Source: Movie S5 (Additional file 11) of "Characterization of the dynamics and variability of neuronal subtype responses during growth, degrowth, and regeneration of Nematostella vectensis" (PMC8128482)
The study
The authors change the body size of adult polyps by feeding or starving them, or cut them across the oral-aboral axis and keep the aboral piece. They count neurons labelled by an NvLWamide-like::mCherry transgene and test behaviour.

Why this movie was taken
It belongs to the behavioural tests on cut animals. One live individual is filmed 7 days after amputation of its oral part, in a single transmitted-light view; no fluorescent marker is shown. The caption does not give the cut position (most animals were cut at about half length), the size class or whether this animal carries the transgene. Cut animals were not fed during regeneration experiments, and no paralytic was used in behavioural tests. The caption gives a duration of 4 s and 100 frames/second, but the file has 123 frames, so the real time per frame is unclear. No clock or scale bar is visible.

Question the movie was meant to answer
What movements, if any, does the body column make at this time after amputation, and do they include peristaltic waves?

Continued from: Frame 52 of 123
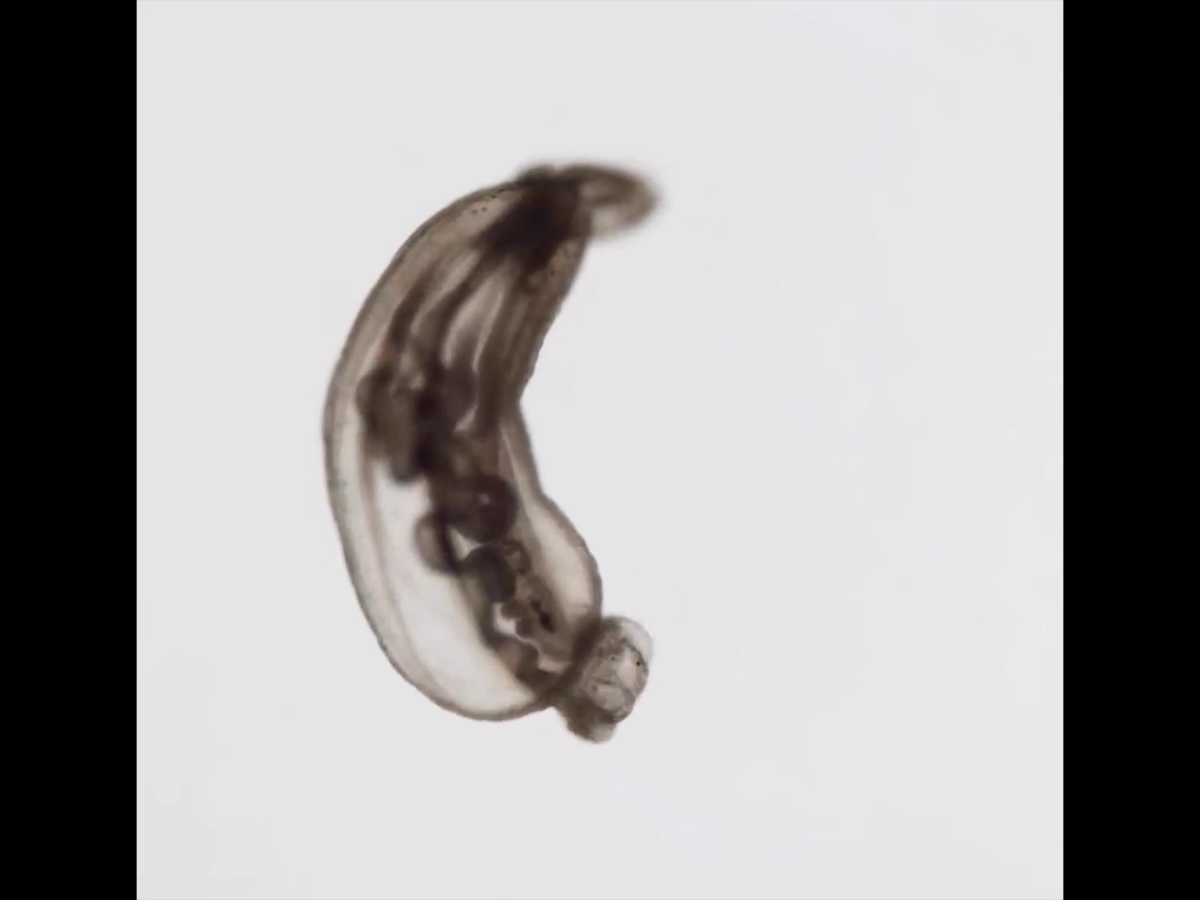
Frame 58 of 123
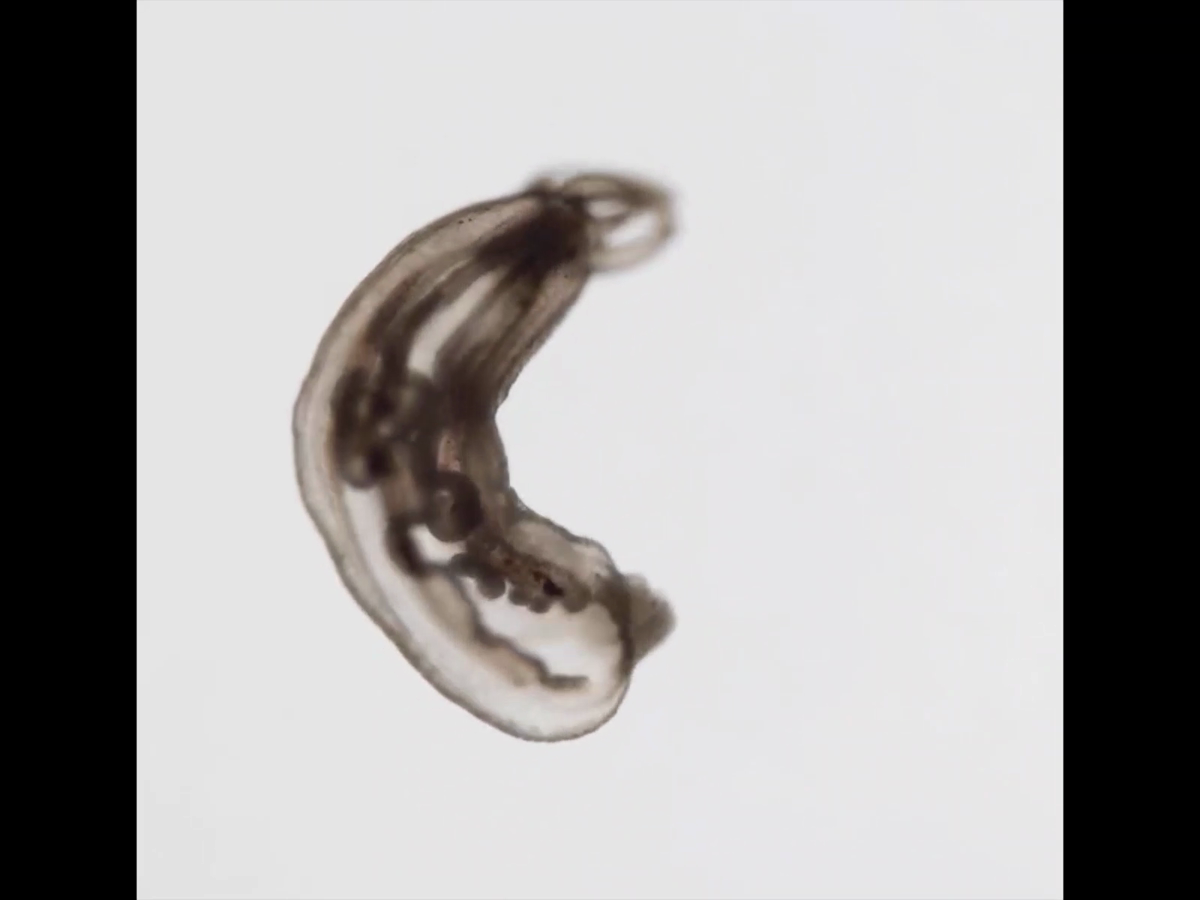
The second wave ends by closing the physa almost completely, as the first did. The puckered lobes lose their clear pockets one after another until only an opaque, cone-shaped stub remains, probably thickly bunched wall holding little fluid. Relaxed column follows directly behind, rounding out beside the stub. There, two mesenteries swing apart and one extends as a free-edged strip into clear fluid, so the fluid pushed orally probably opens the space between them.

Meanwhile the bend tightens and the aboral end swings toward the head. The smooth bulge of the inner wall flattens and wrinkles from the kink toward the stub, while the outer wall straightens but gains only faint angles. Longitudinal shortening on the inner side probably dominates, and a third ring contraction is still unproven. Still, the body looked similar at frame 19, before the second wave, so a comparable sequence is repeating about 38 frames later. The physa has not begun to refill.

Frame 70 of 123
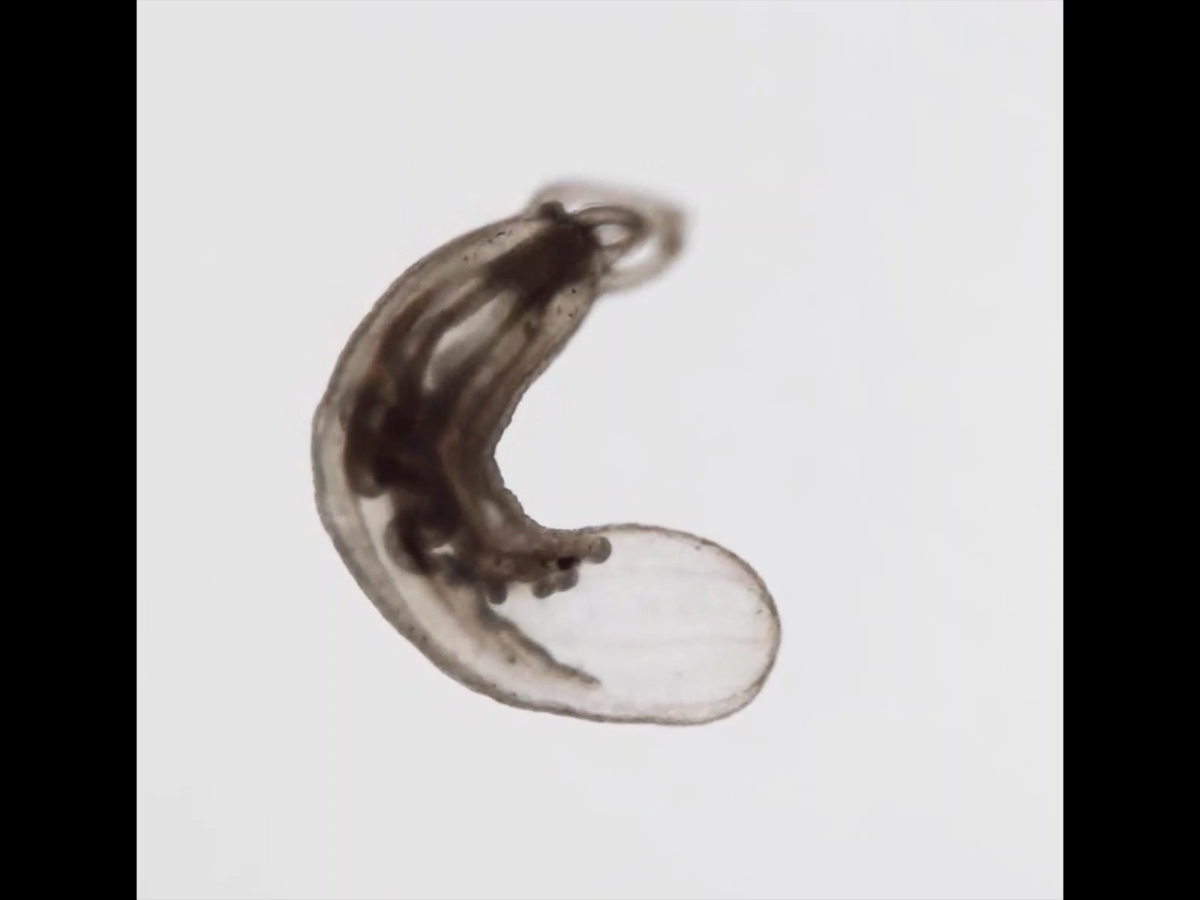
The regenerate relaxes and refills its physa a second time, as contraction builds again in the column. The opaque stub barely changes at first, then opens from its oral edge. It shrinks to a small cap at the tip and disappears, leaving a thin, smooth, distended wall. The faint lines now running lengthwise along this wall are probably mesentery attachments with their parietal muscles, which supports the earlier explanation of the puckered lobes.

Column fluid probably inflates the relaxed physa: the clear pocket under the inner wall closes as that wall clamps onto the mesenteries, and the loops at mid-column crowd together. The mesentery tips stay nearly in place while the lumen opens beyond them.

Late in the interval the outer wall also flattens and wrinkles, and the mid-column narrows. A third ring contraction is therefore more likely than at frame 58, though its aboral travel is not yet shown. The body resembles frame 31, 39 frames earlier, matching the previous repeat interval.

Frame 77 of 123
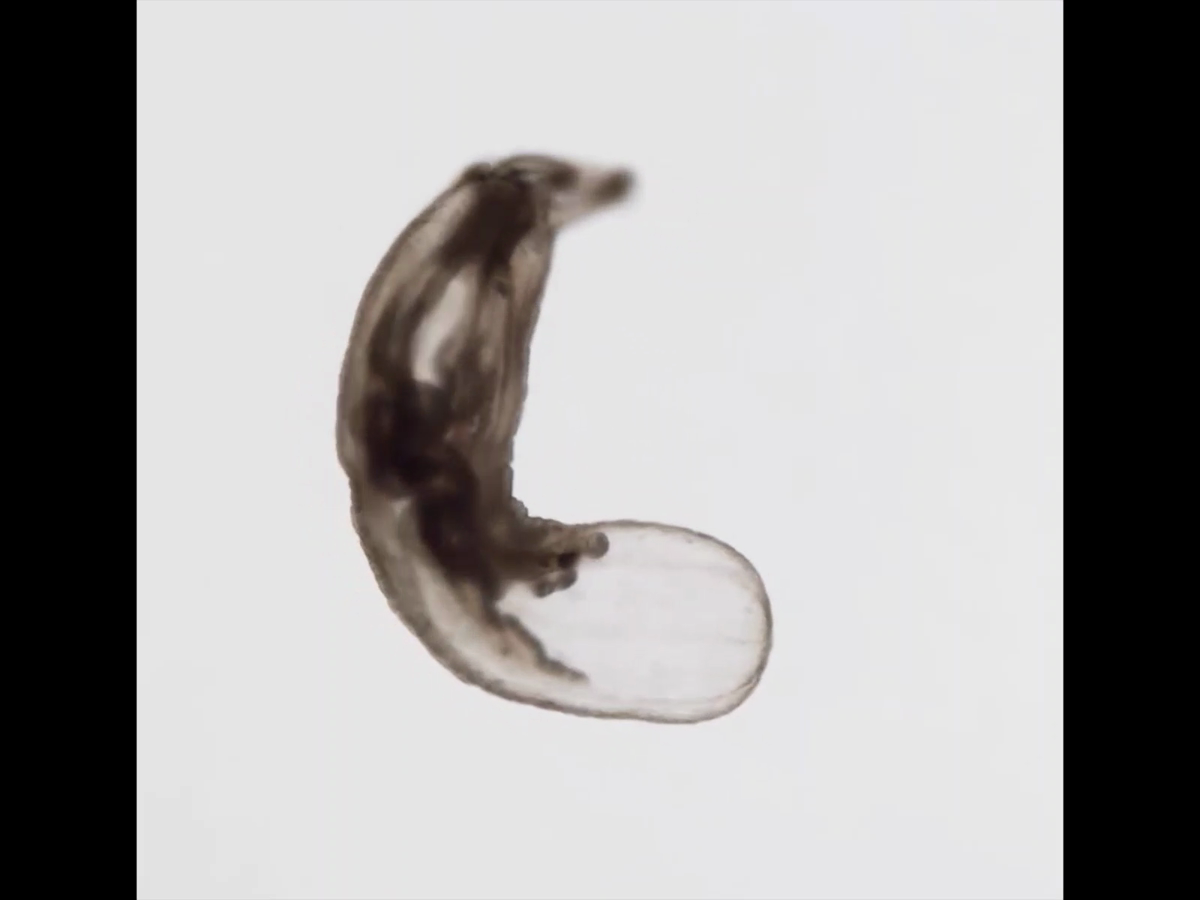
The regenerate launches a third peristaltic wave, resolving the doubt left at frame 70. After a brief near-pause, the flattened outer wall gathers into a shallow indentation at mid-column that shifts aborally. The wrinkled inner fold moves the same way, so both sides again narrow together, as expected if ring muscle is recruited in sequence.

Orally, the column relaxes: its inner wall straightens and the gap between mesenteries behind the pharynx lengthens and widens. At the contraction, the loops bunch up and the clear pocket beside them shrinks. The physa stays distended and its neighbouring mesentery tips barely move, so the wave has not yet displaced much of its fluid. The newly opened space probably fills mostly with fluid from the contracting mid-column, though a slight turn of the body could also reveal it.

The bend opens and swings the head outward, probably as inner-side longitudinal tension eases. The tentacle outline narrows with this swing, so tilting could explain it as well as active curling.

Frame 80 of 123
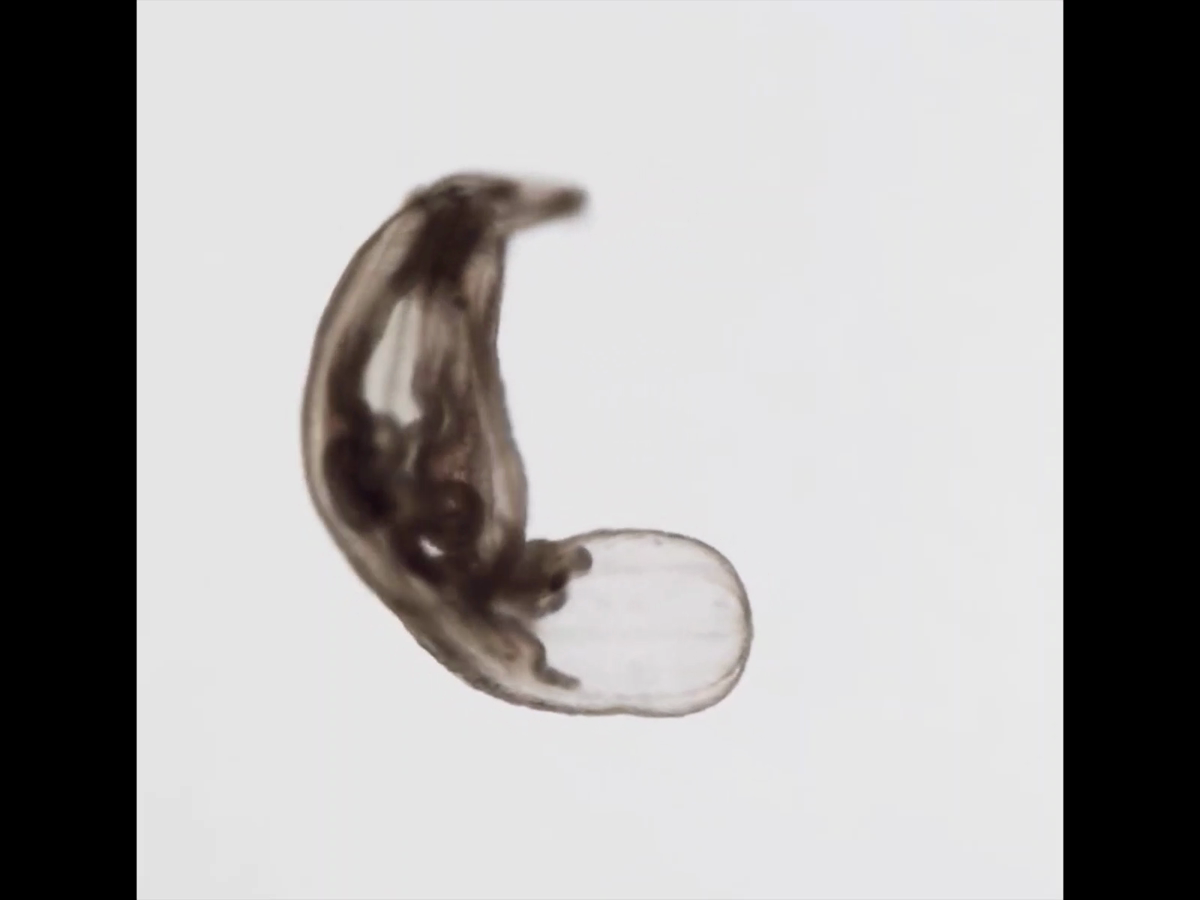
The third wave moves past the bend and closes the inner wall into a tighter crease beside the physa. The inner wrinkles gather into that crease, while the outer indentation slides aborally and broadens into a straight, thickened, wrinkled stretch. Ring muscle is probably being recruited farther aborally on both sides. Most of the change comes in one step mid-interval, but uneven frame timing could exaggerate it.

Orally, the relaxing column widens: both walls smooth and the inner one begins to bulge just behind the crease. The gap behind the pharynx enlarges and a small clear space opens between the crowded mesentery loops, so local refilling probably loosens them. The physa has become only slightly smaller and rounder, and its neighbouring mesentery tips keep their arrangement. Its fluid has therefore probably just begun to leave, a stage like that at frame 41, 39 frames earlier.

The head swings outward with the column while the tentacles keep nearly the same shape, so this looks like passive carriage.

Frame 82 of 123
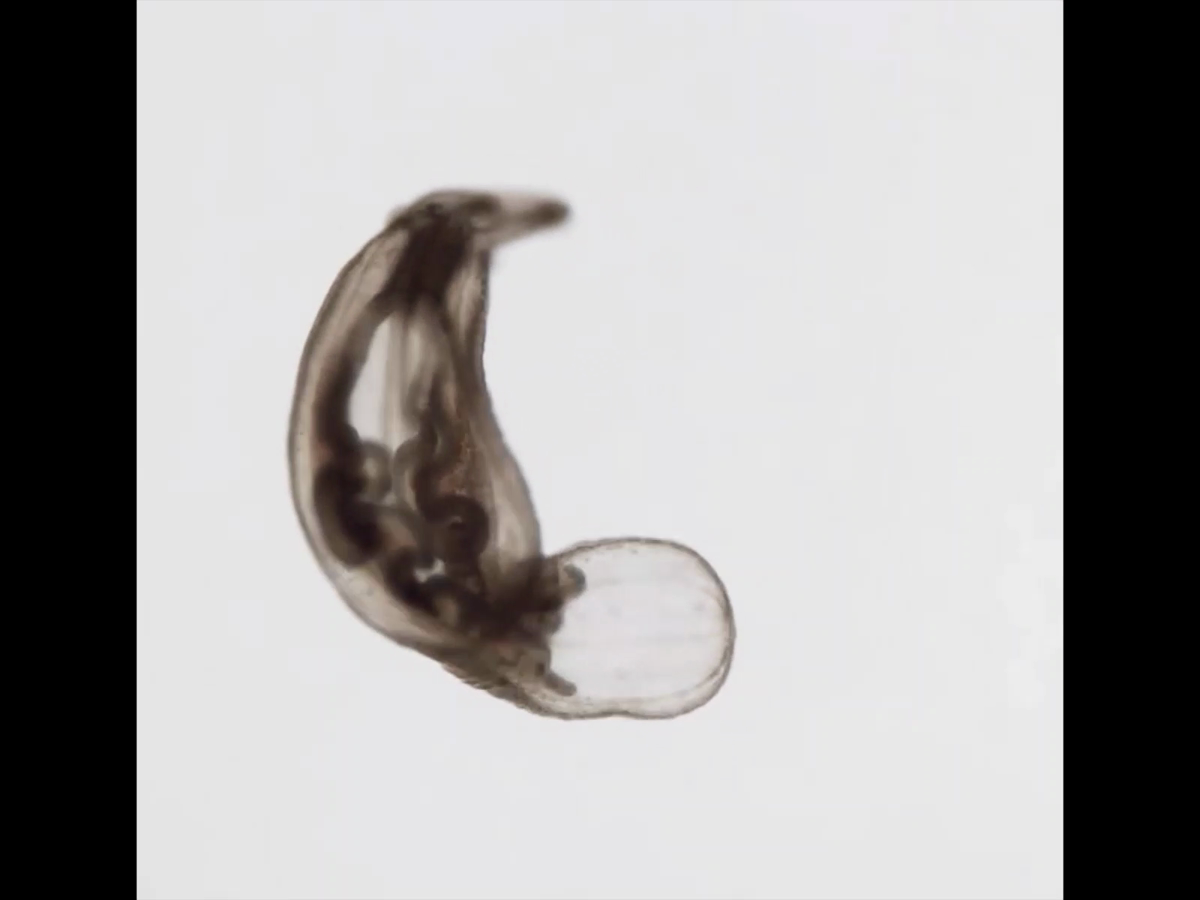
The third wave is now closing around the column just oral to the physa. On the outer side, the broad thickened stretch gathers over two similar steps into a short, finely serrated patch beside a notch. The inner crease stays nearly opposite, so the two sides now form one waist, as in the earlier waves. Ring muscle probably draws this waist in. The fine ridges seem to run across the body axis, so the wall is probably also being compressed lengthwise, perhaps by parietal muscle; ring narrowing alone would tend to fold it lengthwise.

Orally, the column relaxes directly behind the waist: its outer wall bulges, smooths and clears, its inner wall rounds out, and the crowded mesentery loops separate. The physa shortens slightly and its mesentery tips are drawn together at the waist. Some of its fluid is therefore probably passing orally, but most remains, and the still-smooth wall shows no sign of its own contraction.

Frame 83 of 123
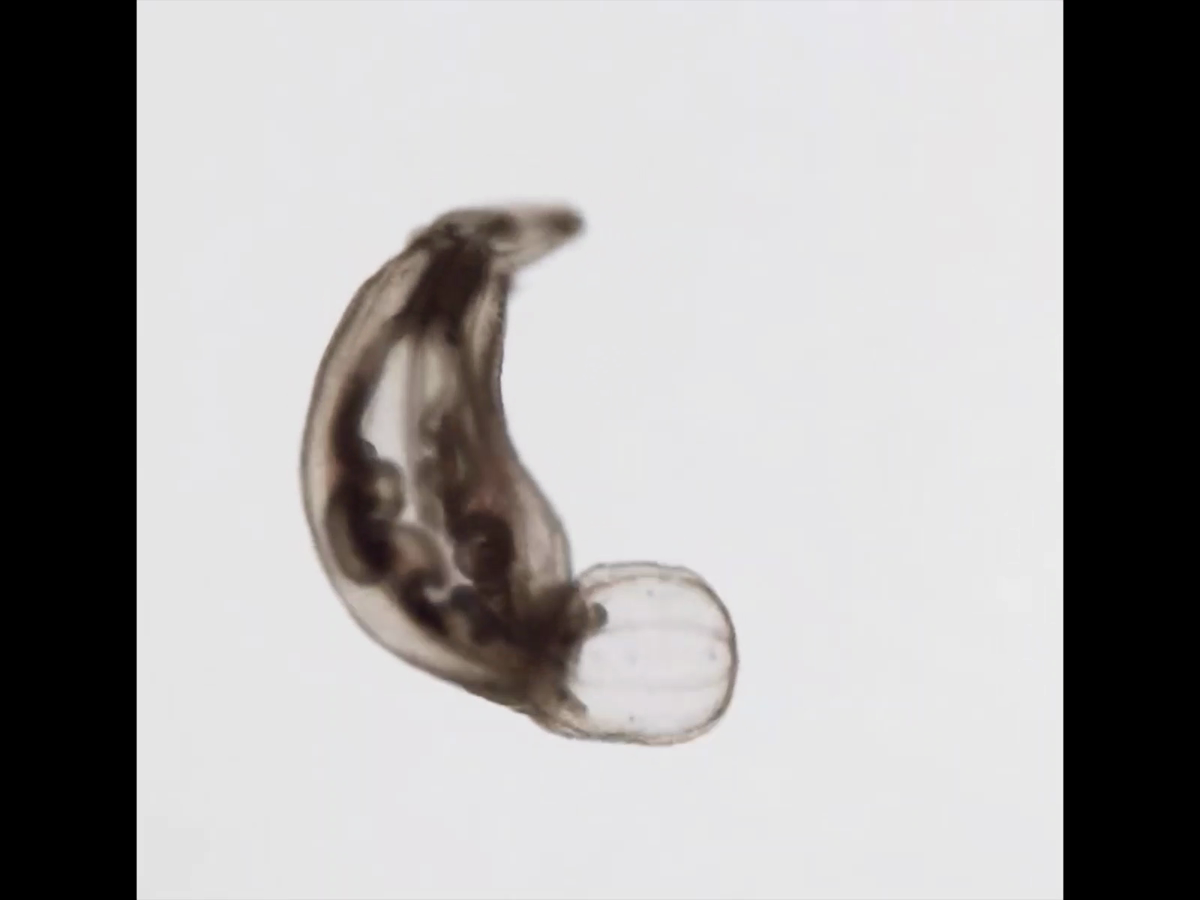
The third wave's ring takes another step aborally, from the end of the column onto the oral edge of the physa. The serrated patch on the outer wall smooths out and only a small dark notch remains farther aborally, so that wall is probably already relaxing behind the ring; its ridges were brief bunching, not lasting folds. The physa shortens along its axis but hardly narrows, as expected if ring muscle is recruited from its oral edge rather than all at once. Its lengthwise lines stand out more and its inner-side edge now shows a double contour, probably one part of the wall bulging behind another as lobes begin to form between the attachment lines.

Orally, the inner wall bulges closer to the crease, and the gap behind the pharynx extends aborally as a channel between mesentery loops. Fluid squeezed from the physa probably helps open it. One mesentery tip still protrudes into the physa, while the others gather at the waist.

The whole animal, head, column and physa, also shifts by more than a tenth of its body width in this single step, the largest jump so far. The sideways shift of the head is therefore passive carriage, and a slight turn of the body could account for part of the sharper lines and the wider channel.

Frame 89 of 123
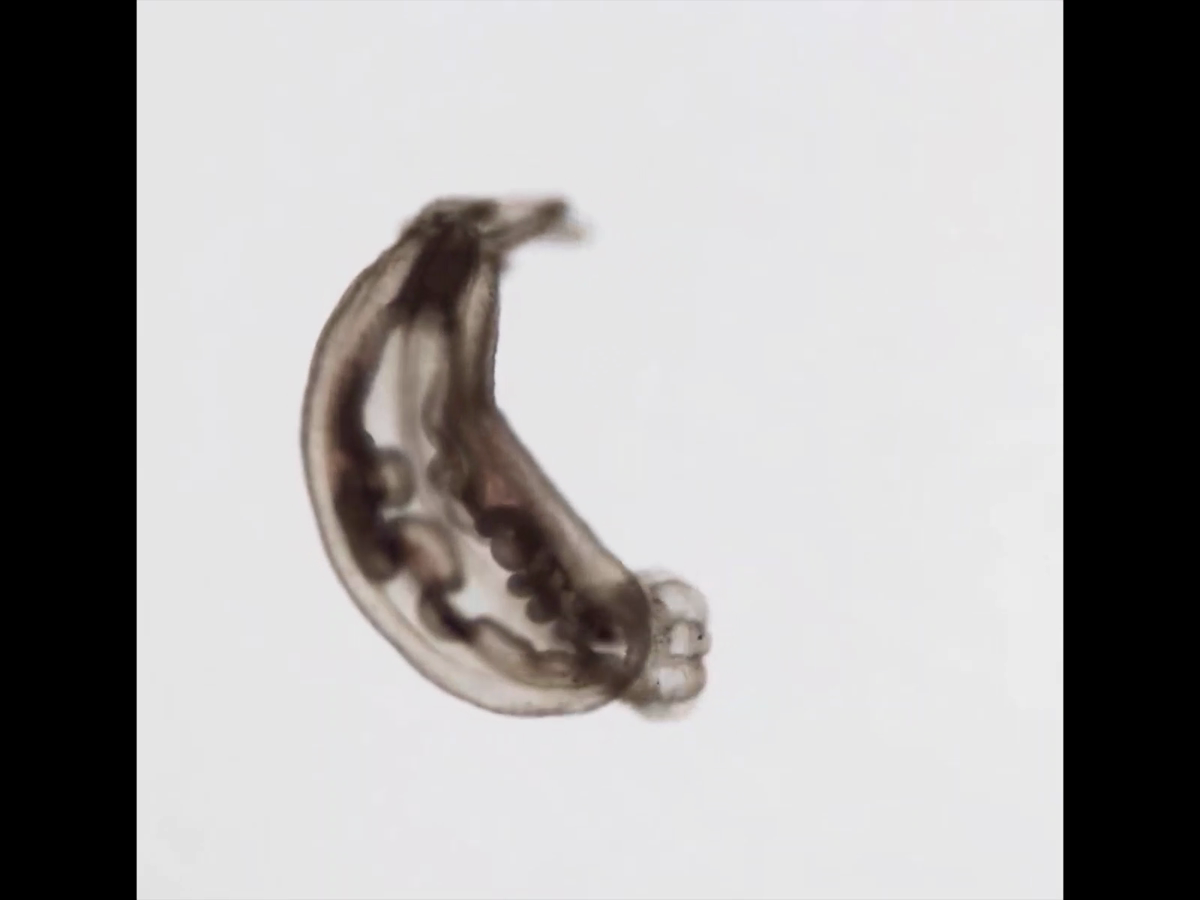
The third wave squeezes most of the fluid out of the physa. The ring advances about three times as far as the tip draws back, with the column's rounded end following directly behind, so the physa shortens far more than it narrows. This again fits ring muscle being recruited row by row.

As the remaining wall loses its stretch, it bulges into lobes whose grooves lie along the lengthwise lines seen earlier. This is the best support so far that mesentery attachments and parietal muscles hold the wall in there, and from other work the ring muscle sheet is joined to the parietal muscles at just such lines (PMC4088927). The lobes begin at about the same stage as in the second wave; they look clearer now probably because the lines lie across the side facing the viewer.

The protruding mesentery tip is drawn into the waist. Orally, the outer wall fills out, the loops spread and a clear slit opens among the gathered tips, probably as displaced fluid enters.

The inner wall's bulge flattens into a straight edge below a sharpening mid-column kink. A fourth contraction may be starting, but the outer wall shows no matching indentation. The stage resembles frame 52, 37 frames earlier.

